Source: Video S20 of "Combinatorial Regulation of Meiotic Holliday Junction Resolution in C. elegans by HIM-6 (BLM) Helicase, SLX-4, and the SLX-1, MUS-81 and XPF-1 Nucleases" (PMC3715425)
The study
The authors combine mutations in DNA-cutting enzymes (nucleases), a helicase and a scaffold protein in the worm C. elegans. They test what these proteins do in processing the DNA intermediates of meiotic recombination, and follow chromosomes in egg cells and newly fertilised embryos.

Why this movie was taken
It is one of a set of live recordings comparing wild type, single mutants and double mutants. This one is the [slx-1; xpf-1] double mutant, lacking two nucleases. The embryo was dissected out and mounted on an agarose pad. Chromatin is marked by histone H2B fused to GFP (HIS-11::GFP), shown in white on grey; the label reads "GFP-Histone". Single panel, widefield DeltaVision microscope; the text suggests a single focal plane. The printed clock (minutes, seconds) runs from 0' 00" to 36' 20", about 10 s per frame. No scale bar is visible in the frames shown, and the genotype is known from the caption only.

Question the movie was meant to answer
How do the chromosomes behave during the meiotic divisions and afterwards in an embryo lacking both nucleases, compared with wild type?

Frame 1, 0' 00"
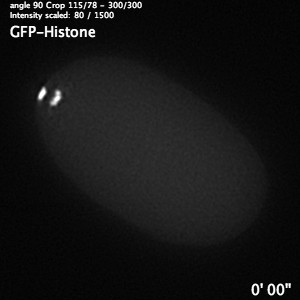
This is a newly fertilised worm embryo completing the meiosis of its egg chromosomes. Normally, crossovers hold six homologous pairs together as bivalents. A small acentrosomal spindle, turned perpendicular to the cortex, separates homologs in anaphase I and sister chromatids in anaphase II. Each division discards one set into a polar body, usually at the future anterior end. The remaining set forms the maternal pronucleus, which meets the sperm pronucleus before the first mitosis.

Crossovers arise from joint DNA molecules, such as Holliday junctions, which must be cut before the homologs can part. XPF-1 and SLX-1 are nucleases implicated in this resolution, alongside others such as MUS-81. The double mutant therefore tests whether homologs stay tethered without both, which could cause chromatin bridges, lagging chromosomes or failed extrusion.

HIS-11::GFP shows the egg chromatin already split into two roughly parallel masses at one pole, a compact one at the cortex and a larger, lobed one just inside. This is most likely anaphase I, although a first polar body beside a meiosis II plate would look similar. No bridge is visible between them, but thin DNA links could escape detection. The sperm chromatin is not visible, probably because it lies out of focus.

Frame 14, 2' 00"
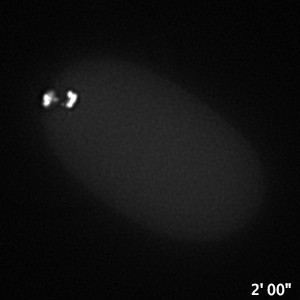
The two chromosome sets are moving further apart, as expected in late anaphase. Their separation grows by roughly half, mostly after the first 30 s, which favours anaphase I over the alternative of a first polar body beside a meiosis II plate. In other work on worm oocytes, microtubules between the separating sets drive much of this late movement by elongating (PMC5684144); the spindle is unlabelled here.

The separation no longer looks clean. From about 0' 50" the cortical set puts out a small spur toward its partner, and the inner set bends into a chevron opening toward the cortex. By 2' 00" faint chromatin lies in the gap, without forming a continuous thread. In the wild-type recording from this study, sets at the same separation stay compact, with a clear gap between them. Probably some chromosome regions are lagging or still joined by unresolved recombination intermediates, which would resist spindle force and trail behind. Tilting of the chromosome sets could produce part of this, and the cortical set's blur around 1' 00" to 1' 10" and again at 1' 50" is probably defocus rather than decondensation.

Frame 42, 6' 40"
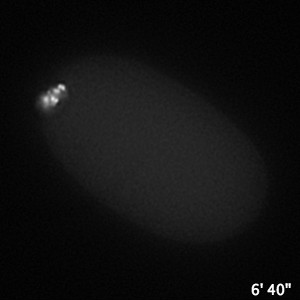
The egg is leaving anaphase I and entering the interval before meiosis II, but its two chromosome sets are not staying apart. They start to draw back together straight after 2' 00", and the distance between them falls by about a third by 2' 50" and about 40% by 3' 10". Meanwhile the inner set loosens into several separate bodies, and from about 2' 30" to 3' 00" a curved strand of HIS-11::GFP chromatin joins it to the cortical set. This strengthens the earlier suspicion of a bridge, probably homologs still tethered by uncut recombination intermediates. Overlap could mimic a link, since in the wild-type recording from this study a single loosened chromosome also lies briefly near the cortical set.

In wild-type oocytes the retained set likewise individualises near the cortex as the meiosis I spindle gives way to the second. In the wild-type and *xpf-1* recordings of this study, however, the two sets are still well apart after the chromosomes individualise. The retraction here is therefore probably not routine, and tethers pulling chromosomes back as spindle force falls could explain it.

From 4' 20" the discrete bodies slowly gather, forming by 6' 40" an irregular cluster against the blurred cortical chromatin. Without a membrane marker, first polar body extrusion cannot be judged, and no orderly metaphase II plate is evident.

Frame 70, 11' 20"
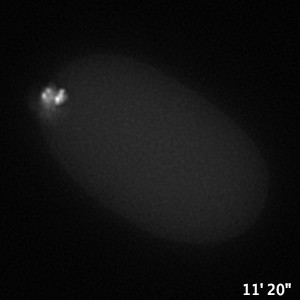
The retained egg chromosomes organise for meiosis II and, before the interval ends, probably start anaphase II. Until about 8' 10" they stay an irregular chain beside the cortical chromatin. By 9' 00" they form a compact array of discrete bodies in roughly paired rows, possibly sister chromatids seen side-on. From 9' 30" the array rounds into a rosette, and at 10' 10" this is an open ring made of two facing arcs.

From about 10' 40" the arcs become two groups parted by a notch, the inner one straightening into a bar, while the groups remain close together at 11' 20". Sister separation as cohesin is cleaved would explain this, and the wild-type recording from this study passes through the same sequence of paired array, ring of two arcs and two bars. The ring is therefore probably the start of separation rather than a plate seen end-on, although rotation of a ring-like plate could mimic it.

The cortical chromatin, probably the first polar body, now lies as a diffuse patch beside the sharp rosette, so it sits at another depth. Some of the earlier apparent rejoining was therefore probably overlap. Any remaining tether has not prevented congression, though thin DNA links would be invisible.

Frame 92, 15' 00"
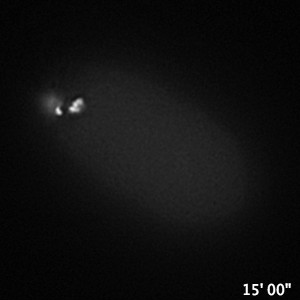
The egg carries out what is most likely anaphase II, separating sister chromatids now that the remaining cohesin can be cleaved. The inner set tightens into a compact bar by about 11' 40", and a gap opens that is clear by 12' 30". The centre-to-centre separation grows by roughly three-quarters between 11' 20" and 13' 20", nearly all through inward movement of the retained set, then levels off. This favours sister separation over the rotating-plate alternative.

Unlike in meiosis I, no chromatin strand spans the gap while it widens. Homolog tethers may therefore have been cut by other nucleases, or broken, before this division, although thin DNA links would be invisible. In other work, bridges left by losing both resolvase pathways are eventually resolved in meiosis II, and LEM-3 is one candidate backup nuclease (PMC6007928).

By 15' 00" the inner set, probably the future maternal chromosomes, has become lobed but is still condensed, with no pronucleus yet. From about 14' 20" a spur appears on the inner side of the outer set, and by 15' 00" it is one small sharp body facing the inner set beside diffuse chromatin. It could be a lagging chromosome or the in-focus edge of the second polar body; the focal plane has shifted, so its smaller size does not show chromatin loss. Polar body extrusion cannot be confirmed without a membrane marker.

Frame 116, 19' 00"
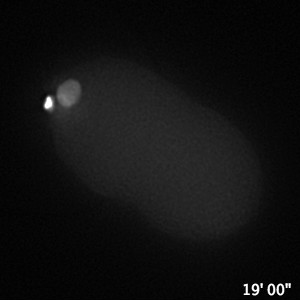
The egg has left meiosis and is building the maternal pronucleus. From 15' 40" the retained chromosomes lose their separate outlines, and by 17' 40" they form one smooth, round nucleus that keeps enlarging to 19' 00". The nuclear envelope has probably closed and protein import is swelling it, while decondensation spreads the histone and dims HIS-11::GFP. No micronucleus is in focus, so the retained set was apparently gathered into one nucleus.

The discarded chromatin stays condensed. At 17' 40" two bodies lie beside the pronucleus: a compact outer one, probably the first polar body coming into focus, and a lobed one at the embryo's edge. The lobed one grew out of the small body seen at 15' 00", so it is more likely the second polar body's set than a lagging chromosome; it then leaves focus. At 17' 00" a chromatin tip points toward it, but no lasting bridge follows.

A shallow mid-embryo indentation is probably pseudocleavage, though refocusing sharpened the outline. The sperm pronucleus remains unseen.

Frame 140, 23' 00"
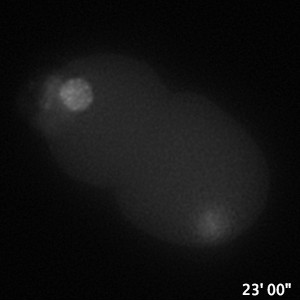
The embryo has entered the pronuclear stage, with the maternal pronucleus still growing and probably starting prophase of the first mitosis. It rounds up and widens by roughly a third, consistent with continued nuclear import. From about 21' 40" its smooth HIS-11::GFP signal turns granular, probably because the chromosomes are condensing after replication, although the changing focus also sharpens texture. It stays near the anterior cortex, so migration has not clearly begun.

A diffuse glow emerges at the opposite pole and is clear by 22' 20". This is most likely the sperm pronucleus, out of focus, its chromatin now carrying histone supplied by the egg cytoplasm. Its position fits the posterior fate normally set by the sperm centrosomes.

The mid-embryo furrow deepens on both sides, supporting pseudocleavage, an actomyosin contraction that accompanies polarisation. The polar body chromatin blurs from 21' 00", most likely through defocus rather than decondensation. No bridge or micronucleus is evident, so earlier meiotic defects have not visibly blocked pronuclear development.

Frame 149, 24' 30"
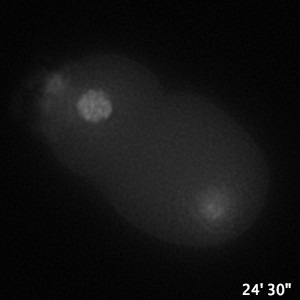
The two pronuclei have begun migrating toward each other. The maternal pronucleus drifts inward slowly until about 24' 10", then faster, ending roughly two-thirds of its own diameter nearer mid-embryo. The sperm pronucleus, still out of focus, also leaves the posterior cortex, and together these moves shorten the gap between them by about a sixth. In other work, dynein on the maternal pronuclear envelope walks along microtubules from the sperm centrosomes. The late acceleration could mean better microtubule capture, though neither is labelled.

HIS-11::GFP in the maternal pronucleus resolves into short, thick strands with darker gaps, at a nearly unchanged diameter. This strengthens the case for prophase condensation over a purely focal effect.

The pseudocleavage furrow flattens on one side while the other notch persists, so cortical contractility is probably relaxing, as is usual during migration.

The polar body chromatin stays at the anterior edge as the pronucleus departs with no visible strand stretching between them, arguing against a substantial lasting tether.

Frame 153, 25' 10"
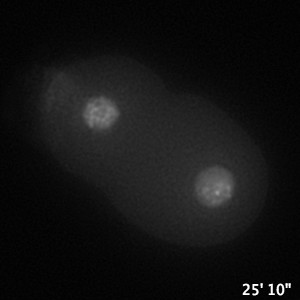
The two pronuclei keep approaching, and a focal shift now shows the paternal one clearly. It is a round nucleus, slightly wider than the maternal one, which confirms that the posterior glow was a nucleus and supports its identity as the sperm pronucleus. The tightly packed sperm chromatin has therefore been remodelled and has probably swollen by nuclear import, as the maternal set did. Its sudden sharpness after 24' 50" is focal, not abrupt growth.

The sperm pronucleus moves steadily off the posterior cortex and toward the embryo's long axis, while the maternal one moves inward by about a quarter of its diameter. The gap shrinks by roughly an eighth, consistent with continuing microtubule-based migration.

HIS-11::GFP forms a mesh of strands in the maternal pronucleus, but remains largely diffuse with a few bright foci in the sperm pronucleus. The paternal chromosomes may be condensing slightly later, though the two nuclei could be cut at different depths. Neither shows an obvious fragment or micronucleus in focus.

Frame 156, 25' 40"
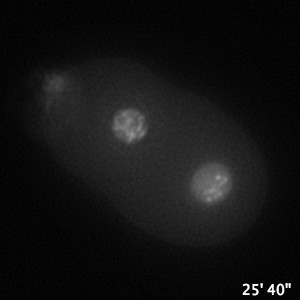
The maternal pronucleus has entered the fast phase of migration and does nearly all the approaching. It barely moves until about 25' 20", then covers most of its own diameter in 20 s, while the sperm pronucleus shifts only slightly. The gap between their centres shrinks by about a quarter. This asymmetry fits the dynein model: the sperm pronucleus carries the centrosomes, so once the maternal envelope engages their microtubules it is reeled toward them. The abrupt start suggests more complete capture, though the microtubules are unlabelled.

HIS-11::GFP resolves into thicker separate strands in the maternal pronucleus. Foci and short strands now also appear in the sperm pronucleus over a diffuse background, supporting paternal condensation that lags slightly, although focus still shifts.

The remaining pseudocleavage notch smooths out by 25' 40", so cortical contractility has probably relaxed. The polar body chromatin, refocusing at the anterior edge, stays behind with no visible strand to the fast-departing pronucleus, again arguing against a substantial tether.

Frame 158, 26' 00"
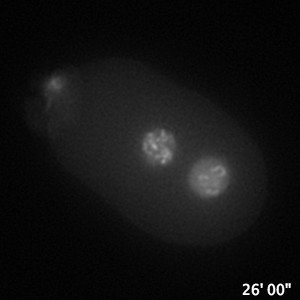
The maternal pronucleus is being reeled in at its fastest pace yet, bringing the pair close to meeting in the posterior half, where worm pronuclei normally meet. It travels about one of its own diameters, with roughly 70% of that in the last 10 s, while the sperm pronucleus creeps only slightly inward. The gap between their facing edges shrinks by about two-thirds, though they do not yet touch. If the egg is a typical 50 µm long, the peak is near 0.5 µm/s, plausible for dynein-driven transport. Acceleration near the sperm centrosomes probably reflects denser microtubule contacts, so more motors pull together.

HIS-11::GFP now outlines thick, separate strands in the maternal pronucleus, and a looped strand and short rods in the sperm pronucleus above a persistent haze. Paternal condensation is therefore progressing but still seems to lag, although shifting focus exaggerates the change.

The polar body chromatin remains at the anterior edge with no visible link, so maternal chromosomes appear free to migrate despite the earlier bridge-like strand.

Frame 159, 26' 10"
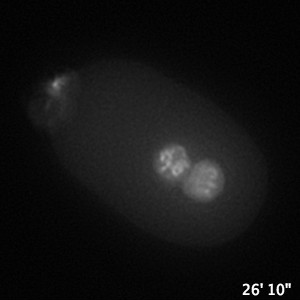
The two pronuclei have met in the posterior half of the embryo, where worm pronuclei normally first touch. The maternal pronucleus covers roughly 60% of its own diameter in 10 s, close to its earlier peak speed. The sperm pronucleus moves inward by about a sixth of its diameter, more than before, as expected if forces between the two grow when they are close.

The maternal pronucleus veers somewhat to one side of the sperm pronucleus's centre. Dynein may be pulling it toward the unlabelled centrosomes, which normally sit beside the sperm nucleus. The two outlines now abut, but a seam remains and their HIS-11::GFP patterns stay distinct. Both envelopes are therefore probably still intact and the parental chromosomes unmixed, although overlap in depth could mimic contact.

Thick maternal strands persist, while the paternal loop blurs, more likely through rotation or focus than decondensation. The polar body chromatin stays anterior, with no visible link.

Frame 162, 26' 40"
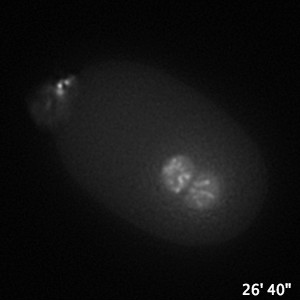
The pronuclei are now pressed together as a pair, but have not started the usual move back to the embryo's centre or the rotation. The maternal pronucleus slows sharply after contact, creeping about a sixth of its diameter by 26' 30". The pair then shifts together by roughly a quarter of a diameter in 10 s, mainly sideways and only slightly posteriorly. This shared motion is compatible with mechanical coupling, probably through the unlabelled centrosomes and microtubules, but a focal change at the same moment could account for much of it.

The facing surfaces flatten along a dark seam, and the two HIS-11::GFP patterns stay separate, so both envelopes are probably still intact, as expected before late prophase.

The paternal chromatin goes from haze with a few foci to several elongated rods by 26' 40", supporting condensation that is catching up with the maternal set. Refocusing exaggerates this and probably explains the sperm pronucleus's narrower outline. No fragment is evident. The polar body chromatin resolves into several condensed bodies, still anterior and with no visible link.

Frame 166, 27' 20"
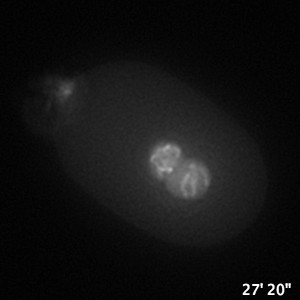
The joined pronuclei have begun centration, the move back toward mid-embryo that places the future spindle before mitosis. They travel together by roughly half a pronuclear diameter toward the anterior, covering over a third of the remaining distance to the embryo's centre, with a brief pause near 27' 00". If the egg is about 50 µm long, that is near 0.1 µm/s, several-fold slower than the maternal pronucleus's peak. In other work, dynein pulling on astral microtubules drives centration. The pair moves several micrometres with unchanged spacing, which strengthens the case for mechanical coupling.

The pair's axis wobbles at 27' 00" but returns close to the embryo's long axis, so the usual rotation is not yet established.

HIS-11::GFP shows thick maternal strands, by 27' 20" mostly at the nuclear periphery, probably against a still intact envelope. The paternal nucleus shows longer, thinner strands over haze, so condensation still seems to lag; its transient bright foci are probably strands seen end-on. The sets remain unmixed, and no chromatin links them to the defocused polar body chromatin.

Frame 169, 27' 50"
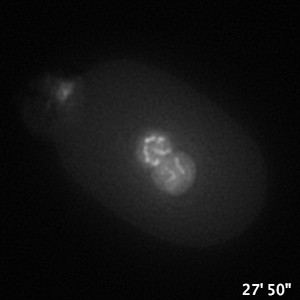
The joined pronuclei continue centration and may be starting the rotation that aligns the spindle with the embryo's long axis. The pair moves steadily anteriorly by roughly 0.4 of a pronuclear diameter in 30 s, covering about half the remaining distance to the centre. Pace and spacing match the previous interval, as expected for a coupled pair under sustained dynein pulling.

The line joining the pronuclei also tilts about 10–15° away from the long axis. In wild type, centrosomes flank the seam, so the pronuclei must end up side by side for the spindle to lie lengthwise. This direction fits, but the earlier wobble makes the onset tentative.

HIS-11::GFP now resolves maternal strands as thicker, separate, sometimes beaded rods, several lining the periphery, so prophase condensation is advancing. The paternal nucleus shows only a few in-focus rods over haze, consistent with its lag. The seam persists, with no sign of envelope breakdown or of a micronucleus in focus.

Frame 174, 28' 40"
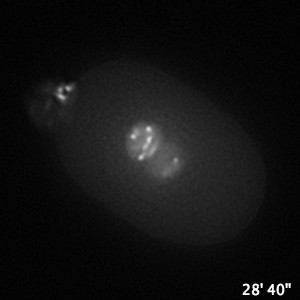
The joined pronuclei have now brought themselves to mid-embryo, so centration is nearly complete, but the rotation has not progressed. The pair travels about a third of a pronuclear diameter anteriorly in 50 s, slower on average than before, and its midpoint ends at the embryo's centre. The tilt I suggested might begin rotation eases by 28' 00" and then holds at only about 10–13° from the long axis, so it was probably mostly a wobble of a coupled pair under fluctuating microtubule pulls. Rotation out of the focal plane remains possible.

Maternal HIS-11::GFP strands become fewer, thicker rods and bright spots, probably chromosomes seen end-on, consistent with advancing prophase. By 28' 40" two rods lie near the seam, too few to call alignment. The paternal nucleus loses its rods and dims; the polar body chromatin sharpens meanwhile, so refocusing or tilt explains this better than envelope breakdown. The parental sets remain unmixed.

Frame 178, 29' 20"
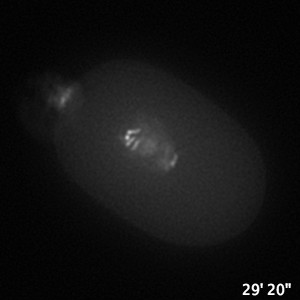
The embryo is probably passing from prophase into prometaphase, with the pronuclear envelopes starting to become permeable. Soluble HIS-11::GFP should then leak into the cytoplasm, leaving only chromatin-bound histone. The paternal nucleus fades and by 29' 10" shows one crisp rod with almost no surrounding haze, while the polar body chromatin stays in focus, so defocus alone is a poor explanation. The maternal nucleus keeps its round glow until then, and by 29' 20" this too has mostly faded. A focal change in that last step weakens the maternal evidence, and a faint residual glow remains between the sets. The earlier paternal dimming may thus have partly been early leakage rather than focus alone.

The chromosomes are now highly condensed: four or so short maternal rods cluster on the anterior side, and the paternal rods lie on the posterior side. The sets remain unmixed, with no metaphase plate yet. The maternal nucleus drifts about a fifth of its diameter anteriorly by 29' 10", but rotation is not evident.

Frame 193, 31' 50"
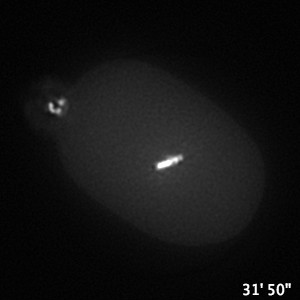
The embryo has built its first mitotic spindle and gathered both parental chromosome sets onto one metaphase plate. The gap between the sets closes steadily until 30' 30"; by 31' 00" they form one beaded line, and by 31' 50" a compact bar. Unlabelled spindle microtubules captured by kinetochores probably drive this congression. The residual nuclear haze vanishes, supporting loss of the pronuclear barrier. No chromosome clearly remains off the plate in focus, so chromosomes inherited from the mutant meiosis appear able to congress.

At 31' 00" the plate lies only about 15° from the embryo's long axis, implying a still largely transverse spindle. It reaches about 25° by 31' 20" and about 53° by 31' 50", so the rotation absent earlier is happening late. It turns opposite to the small prophase tilt, so that tilt was not the start of this rotation. The plate also moves posteriorly by about an eighth of the embryo's length, crossing the centre. Stronger posterior cortical pulling, known in wild type to displace the spindle, probably explains this. The polar body chromatin stays condensed and unlinked.

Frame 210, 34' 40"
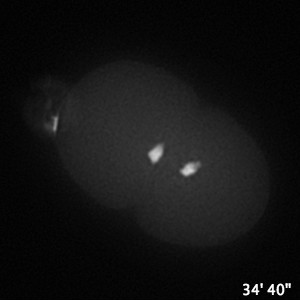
The embryo separates its first mitotic sister chromatids and begins cytokinesis. By 32' 20" the plate has split into two nearly parallel bars, as expected for holocentric worm chromosomes, which are pulled along their length. Their separation nearly doubles by 32' 50", then grows more slowly. Spindle elongation by cortical pulling probably dominates, as in wild type, although the spindle is unlabelled. The spindle turns further during early anaphase and ends near the long axis, so late rotation has largely corrected its alignment.

No HIS-11::GFP bridge or lagging chromosome is seen. A small spur on the posterior set at 32' 50" is absorbed by 33' 40", so the meiotic defects have not visibly disrupted this division, although thin DNA links could escape detection.

Opposing furrows appear by 33' 40" and deepen, probably because spindle signals activate RhoA and contract an actomyosin ring. Both chromosome sets broaden and dim by 34' 40", consistent with telophase decondensation. The polar body chromatin remains condensed outside.

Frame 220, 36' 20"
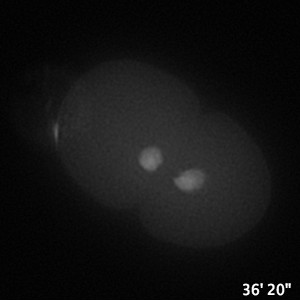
The embryo is finishing telophase, rebuilding one nucleus in each prospective daughter, AB anteriorly and P1 posteriorly. From about 35' 30" both chromosome sets swell and lose their angular outlines, while HIS-11::GFP dims and smooths over unchanged cytoplasmic signal, so decondensation fits better than bleaching. The nuclear envelopes have probably resealed, with import driving the swelling.

The anterior nucleus is round by 36' 00", whereas the posterior one stays elongated with a tapered tip. That tip probably reflects chromosomes still rounding up from its earlier elongated shape; a stretched remnant is possible, but no strand reaches the sister nucleus. Their centres separate by about another fifth, on opposite sides of the cleavage plane.

The furrow notches persist with little further deepening, and closure cannot be judged without a membrane marker. No micronucleus is in focus. Thus, despite the bridge-like strand in meiosis I, this double mutant embryo reaches two daughter nuclei without an obvious mitotic defect, though small losses or DNA damage could go unseen.

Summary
The egg halves its chromosomes twice, discards the surplus, and pools the rest with the sperm's. HIS-11::GFP shows two egg chromatin sets parting at 0' 00" to 1' 50", most likely anaphase I. Chromatin then appears in the gap, and after 2' 00" the inner set draws back toward the cortex while a bridge-like strand spans the gap (about 2' 30" to 3' 00"). Retained chromosomes form a paired array by 9' 00" and a rosette by 9' 30", then separate without a visible strand from about 10' 40" to 13' 20", probably anaphase II. By 17' 40" they form one round maternal pronucleus.

Both pronuclei condense their chromosomes, and the maternal one, probably pulled by dynein toward the sperm centrosomes, meets the other at 26' 10". The pair centres by 28' 40". The nuclear barrier is probably lost around 29' 20", and one metaphase plate forms by 31' 50". Sisters separate by 32' 20", furrows start by 33' 40", and two nuclei are reforming at 36' 20", although completed cytokinesis is not shown.

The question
This movie answers partly. Trailing chromatin (0' 50" to 2' 00"), the strand and the retraction suggest that homologs were still linked in meiosis I, as expected if joint molecules were left uncut. In the study's wild-type and *xpf-1* recordings, sets at the same separation stay compact with a clear gap, and they are still well apart after the chromosomes individualise. Overlap or tilt could still mimic part of this. Meiosis II shows no strand, so any links were probably resolved or broken by then; other work also reports such bridges resolving in meiosis II (PMC6007928). A single maternal pronucleus (17' 40" to 19' 00") and a first mitosis without a visible bridge (32' 20" to 36' 20") follow.

One embryo per genotype cannot establish how often this happens, and without an *slx-1* recording beside it I cannot say that both nucleases must be missing. A single focal plane hides thin DNA links, small fragments and aneuploidy.

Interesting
First, the spindle aligned late. The joined pronuclei stayed within about 20° of the long axis, and most turning came after 31' 30". Wild type also finishes late: its pair was turned only about 30° when the chromosomes were released, and its plate went from about 40° to nearly 70° before anaphase. The *xpf-1* embryo and two other double mutants had turned about 65–75° by then. This embryo is therefore an extreme of a small, variable sample, and losing recombination nucleases is an unlikely cause. Tubulin and centrosome markers, imaged in depth in many embryos, would test this.

Second, paternal condensation seemed to lag: at 26' 00" and 27' 50" the sperm pronucleus has fewer strands over more haze. In the wild-type recording the two nuclei have similar texture before meeting, but the paternal one also looks hazier afterwards, so this need not be a mutant effect. Later replication, more unbound histone in a wider nucleus, or focus could explain it. Confidence is low. A PCNA marker with z-stacks would help.

Third, a dim lobe surrounds the polar body chromatin beyond the anterior cortex at 26' 00" and 27' 50". It could be a large polar body or out-of-focus light. A similar dim halo appears around one polar body in the *xpf-1* recording, where meiosis I separated cleanly, so it is weak evidence for an anaphase obstructed by linked chromosomes. Confidence is low. A membrane marker would distinguish these, and comparison with *spo-11* mutants, which lack meiotic breaks, would test any link to recombination.

